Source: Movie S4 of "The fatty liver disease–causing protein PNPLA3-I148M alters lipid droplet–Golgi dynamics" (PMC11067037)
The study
The authors use CRISPR to edit the native PNPLA3 gene in human Hep3B hepatoma cells, making a line homozygous for the I148M variant, the strongest known genetic risk factor for fatty liver disease. They compare it with wild-type Hep3B cells to learn where the protein is found and what the variant does to the cell.

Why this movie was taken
It is one of four matched time courses (wild-type or I148M cells, untreated or given oleic acid, a fatty acid). This one shows I148M cells with oleic acid (200 µM in the matching figure). Imaging is live and label-free, by 3D holotomographic microscopy (Nanolive): there is no dye, and grey level reflects refractive index. The paper identifies lipid droplets by their high refractive index (bright). Single panel, field about 275 × 275 µm, one image every 3 min for about 24 h. Imaging began about 1 h after oleic acid was added; the printed clock runs from 0.00 to 23.95 h. Scale bar 30 µm.

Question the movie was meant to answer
Does the lipid droplet content of I148M cells change over a day in oleic acid, and if so how and when?

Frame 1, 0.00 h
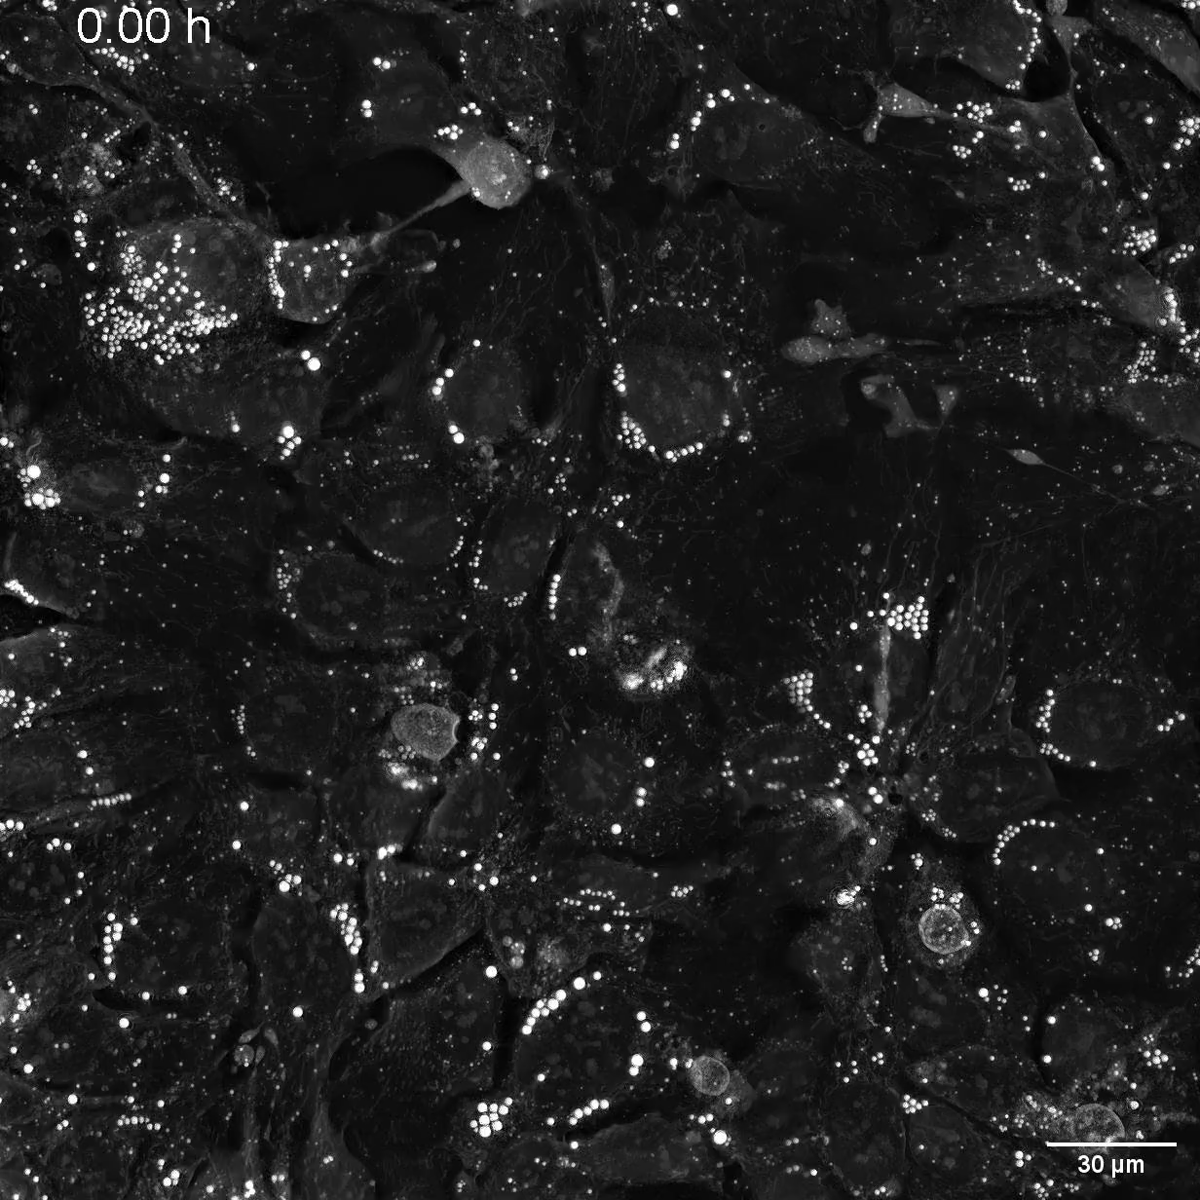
These Hep3B hepatoma cells are handling a fatty acid load by storing it. Liver cells activate incoming oleic acid to oleoyl-CoA, and enzymes of the endoplasmic reticulum esterify it into triglyceride, which buds into the cytoplasm as lipid droplets. Lipases such as ATGL, with its co-activator CGI-58, break the droplets down again, so droplet content is the balance of synthesis and breakdown. PNPLA3 sits on droplets. In other work, the I148M form loses most of its hydrolase activity, accumulates there and is thought to sequester CGI-58 away from ATGL. The movie asks how that balance runs over a day of oleate.

At the start, about 1 h into oleate, nearly every cell already holds droplets, seen as dense, high-index spheres mostly 1–2 µm across. Many line the nuclei in arcs, probably in the ER-rich perinuclear cytoplasm, while tinier ones are scattered through the spread cell bodies. Loading is very uneven: one cell carries well over a hundred droplets, while neighbours have a short row. Some of this store probably predates the oleate, and one frame cannot separate the two. Most cells are flat and attached, with visible nucleoli; a few are compact and rounded, perhaps dividing, detaching or dying.

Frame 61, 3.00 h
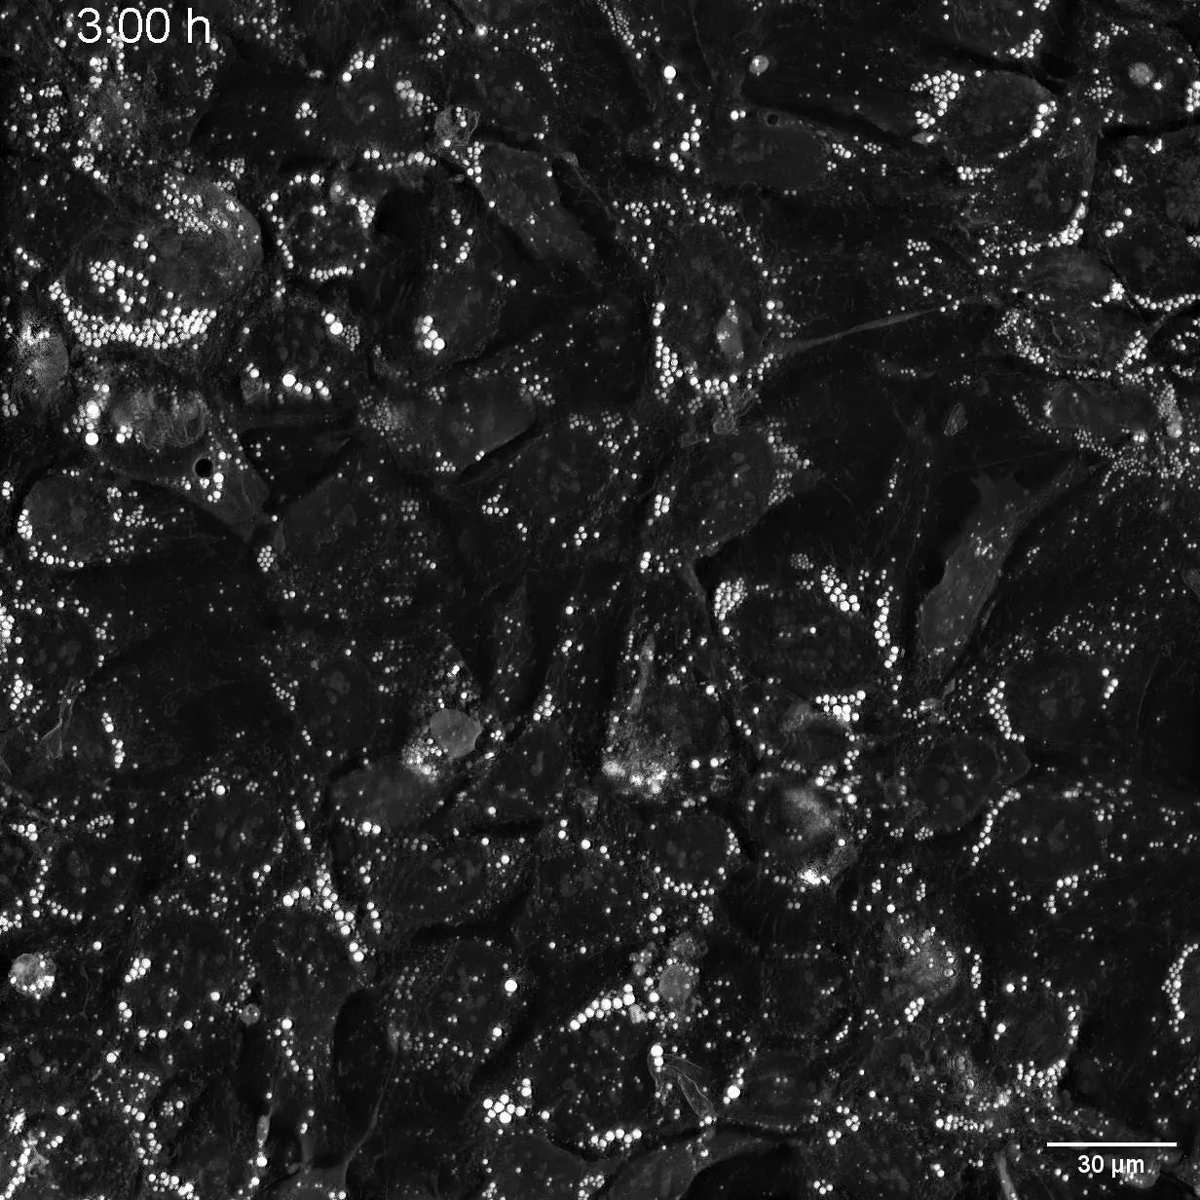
Storage is outpacing breakdown. Over these three hours droplets become more numerous in most cells, including spread cells that began with only a short row, and the rise looks gradual rather than a burst. Most of the gain is in small droplets, strung around nuclei and scattered into the outer cytoplasm, while the larger ones grow little. That pattern suggests the ER is still budding new droplets from freshly made triglyceride, more than old ones are swelling or fusing. Slowed lipolysis from I148M could add to it, but this movie alone cannot separate the two.

The most heavily loaded cell gathers its scattered droplets into a packed crescent at one side of the cell, so part of its change is relocation, probably along microtubules. The cells stay motile: the rounded, tethered cell near the top flattens and spreads, so it was not dying. One cell acquires a low-index, probably fluid-filled vacuole, the optical opposite of a lipid droplet.

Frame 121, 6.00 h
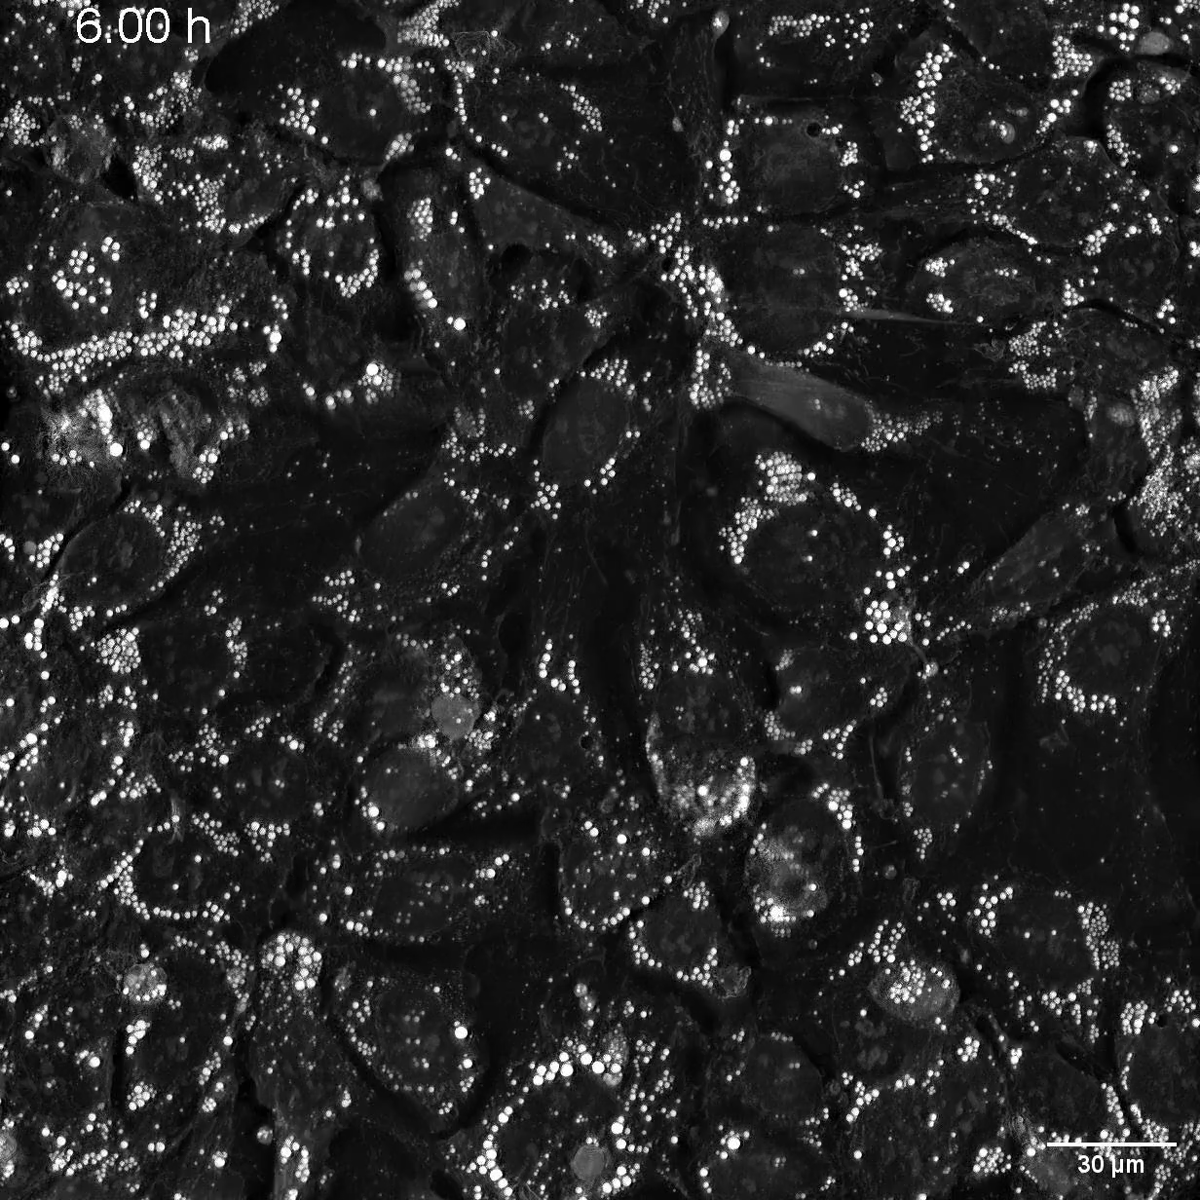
Storage continues, and the I148M cells are also gathering dispersed droplets into perinuclear stores. At 3 h many small droplets lay scattered through the outer cytoplasm. By 6 h much of that periphery is sparser, while rings, crescents and grape-like clusters hug the nuclei. In a large cell right of centre the loose upper arc tightens step by step into a packed cluster, and a second cluster, already packed at its lower border, shifts round to the opposite side of the nucleus. Dynein-driven transport along microtubules probably does this, helped by cells drawing in their thin margins, since several look more compact and sharply bordered.

The gain is real and not only packing: droplet area across the field grows by about a quarter over these three hours, and droplet number by about a sixth, so new droplets still form while the average one enlarges a little. Storage is nevertheless slowing, to about half its rate in the first three hours. Clustered droplets mostly keep separate outlines, so they are packing rather than fusing wholesale; modest swelling from added triglyceride is likely. Cells remain unevenly loaded, and I see no sign of widespread death from the oleate.

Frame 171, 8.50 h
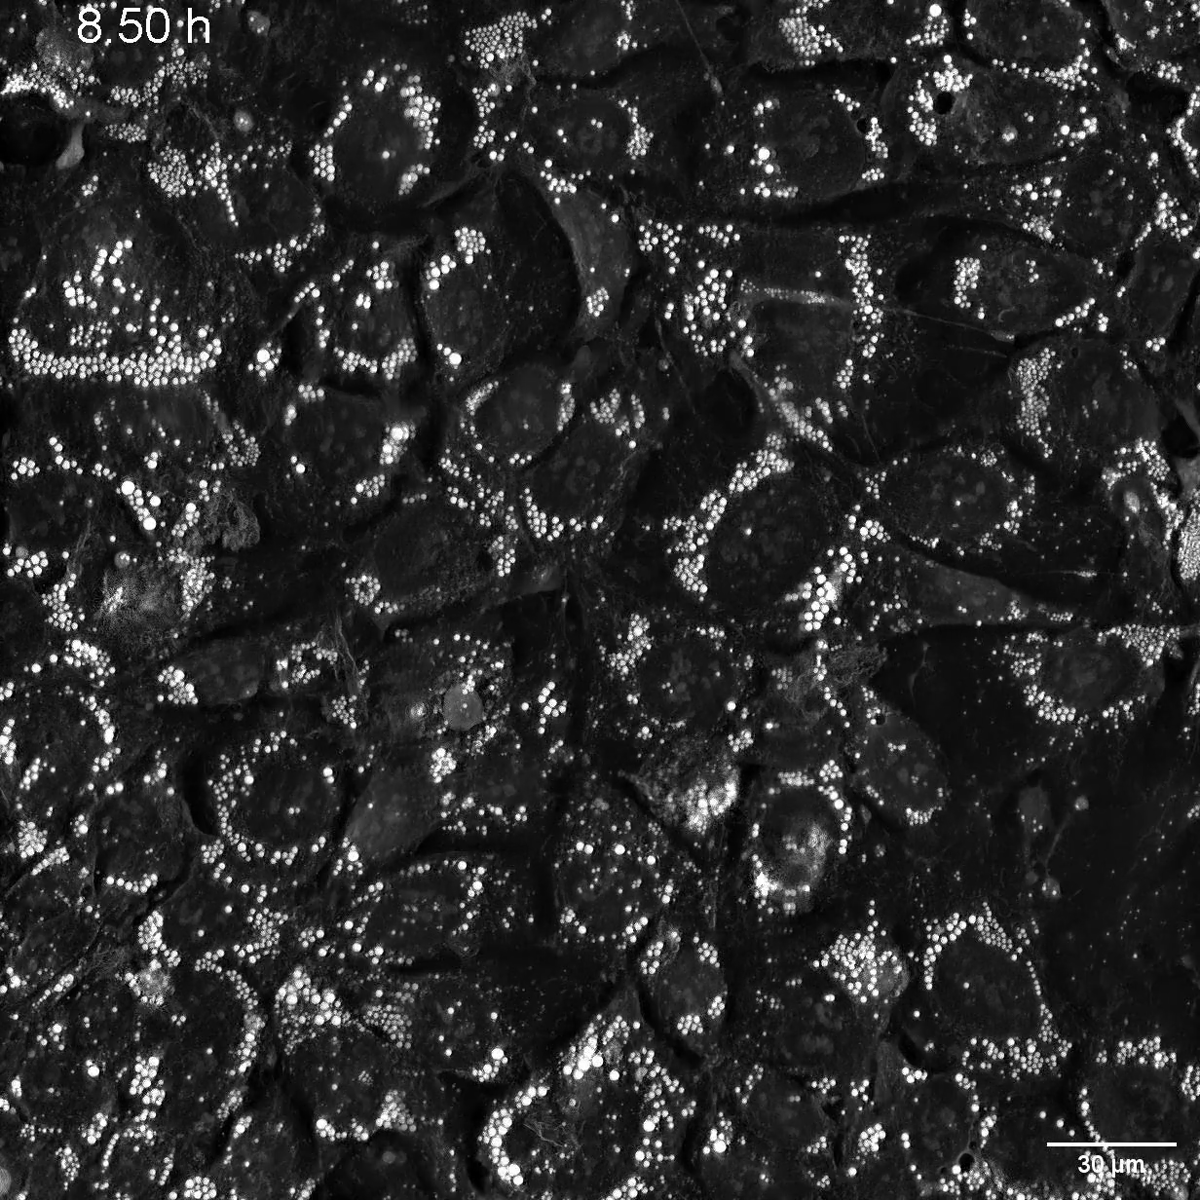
The I148M cells are still storing fat, mostly by adding droplets and only slightly by enlarging them. Across the field droplet number rises by about 9% and droplet area by about 13% in 2.5 h, so storage is slower than before but not over. In the large cell at upper left, a loose band of droplets tightens steadily into a shorter, ordered raft along one side. Its droplets stay about 1.6 µm apart, centre to nearest centre, so they become better packed without measurable growth. Their outlines stay separate, so wholesale fusion is unlikely. The small size increase elsewhere probably comes from triglyceride made on the droplet surface, for example by DGAT2, or from lipid passed between touching droplets; slowed lipolysis would also favour it.

Other cells keep their stores in perinuclear rings and clumps, while fine droplets become sparser in several outer margins, extending the earlier gathering. I see no net breakdown. Loading remains uneven, which suggests that cells differ in uptake or turnover. Cells still migrate and reshape, and one at upper right has a prominent low-index vacuole among its droplets, so storage does not halt normal activity.

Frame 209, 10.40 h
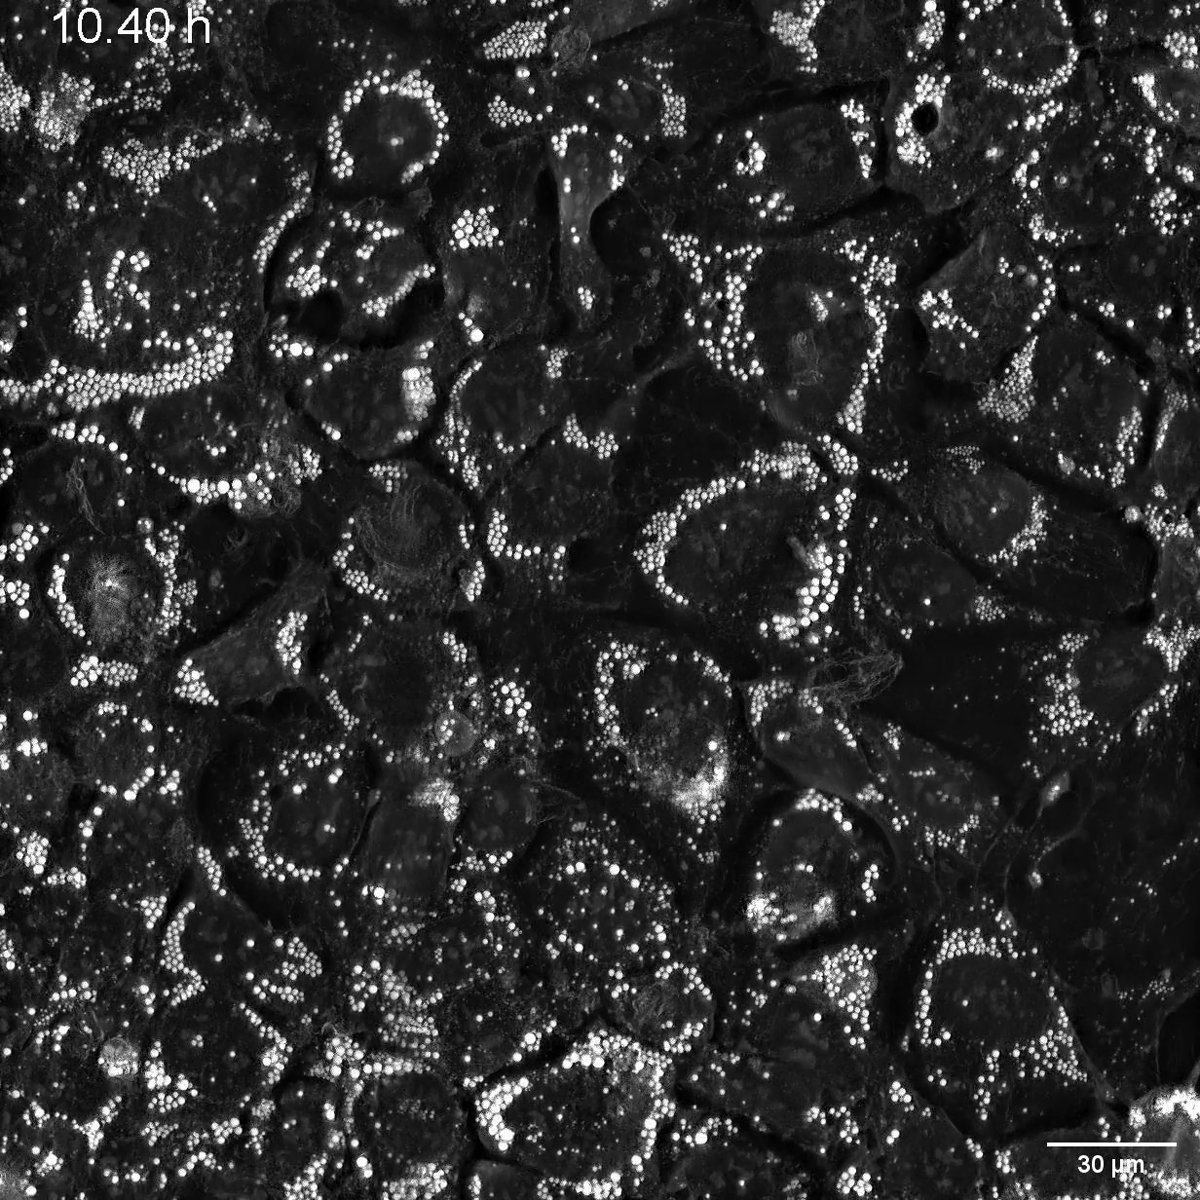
The I148M cells go on adding fat slowly while rearranging it. Droplet area and number across the field both rise by about 7–8% in 1.9 h, so esterification still outruns lipolysis at the level of the culture, and I see no sign of net breakdown. In the large cell at upper left, the raft of droplets stays together and bends from a straight band into a shallow curve while its droplets keep separate outlines. They are probably held together by crowding and cytoskeletal confinement as the cell changes shape. In the cell just below, scattered droplets gather by stages into an arc along one side, and the large cell right of centre extends its opposing clusters into a nearly closed perinuclear ring.

Droplet spacing in the raft does not change, so the added fat appears mainly as more droplets in other places rather than as swelling of this store. One raft is therefore a poor guide to the whole culture. The low-index vacuole in the upper-right cell has enlarged, probably by fluid uptake or endosomal fusion, which is separate from fat storage. Cells keep shifting and reshaping without widespread death.

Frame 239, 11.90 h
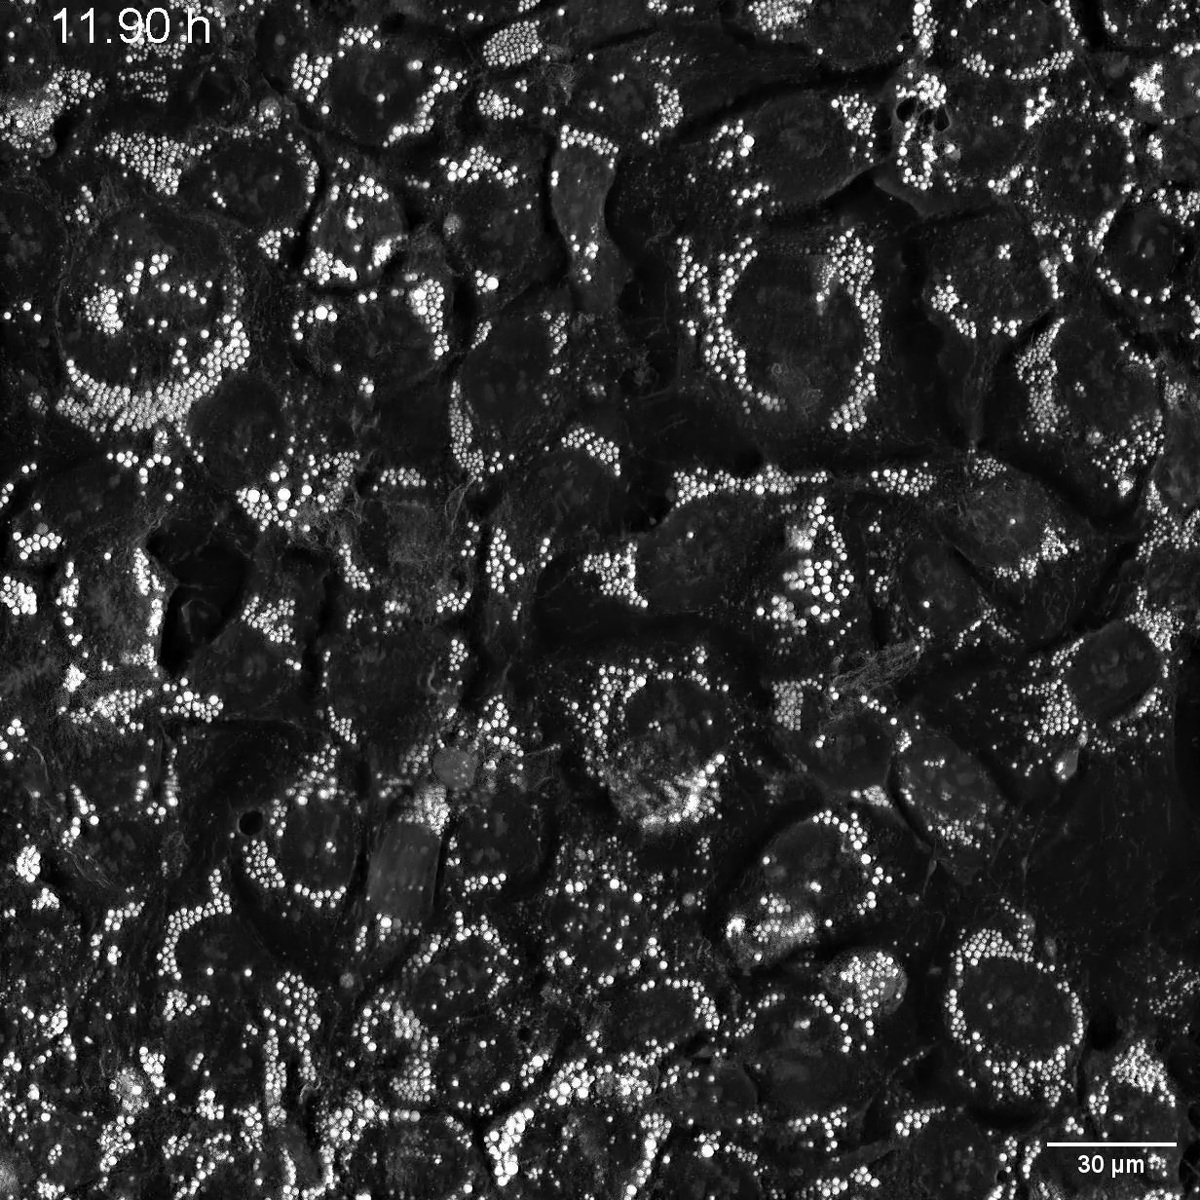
The I148M cells hold their fat store and keep reorganising it, with no clear net gain or loss. In the large upper-left cell, the shallow raft curls steadily into a deep crescent along the rounding cell's inner edge; its droplets stay separate and similar in size, so this is repacking rather than fusion. In the cell below, the arc draws into a compact clump, and a lower-right cell closes its droplets into a perinuclear ring.

Gathering is also reversible. Right of centre, the nearly closed ring opens over about an hour into a straight band along one border, a cluster at one tip and a looser group on the other side. Cell shape and motor-driven transport probably set these patterns, so clustering alone is a poor measure of content.

The upper-right cell's single vacuole gives way late to several smaller ones, probably by fragmentation or partial emptying. At left, a low-index gap opens between neighbours, suggesting that cell margins retract.

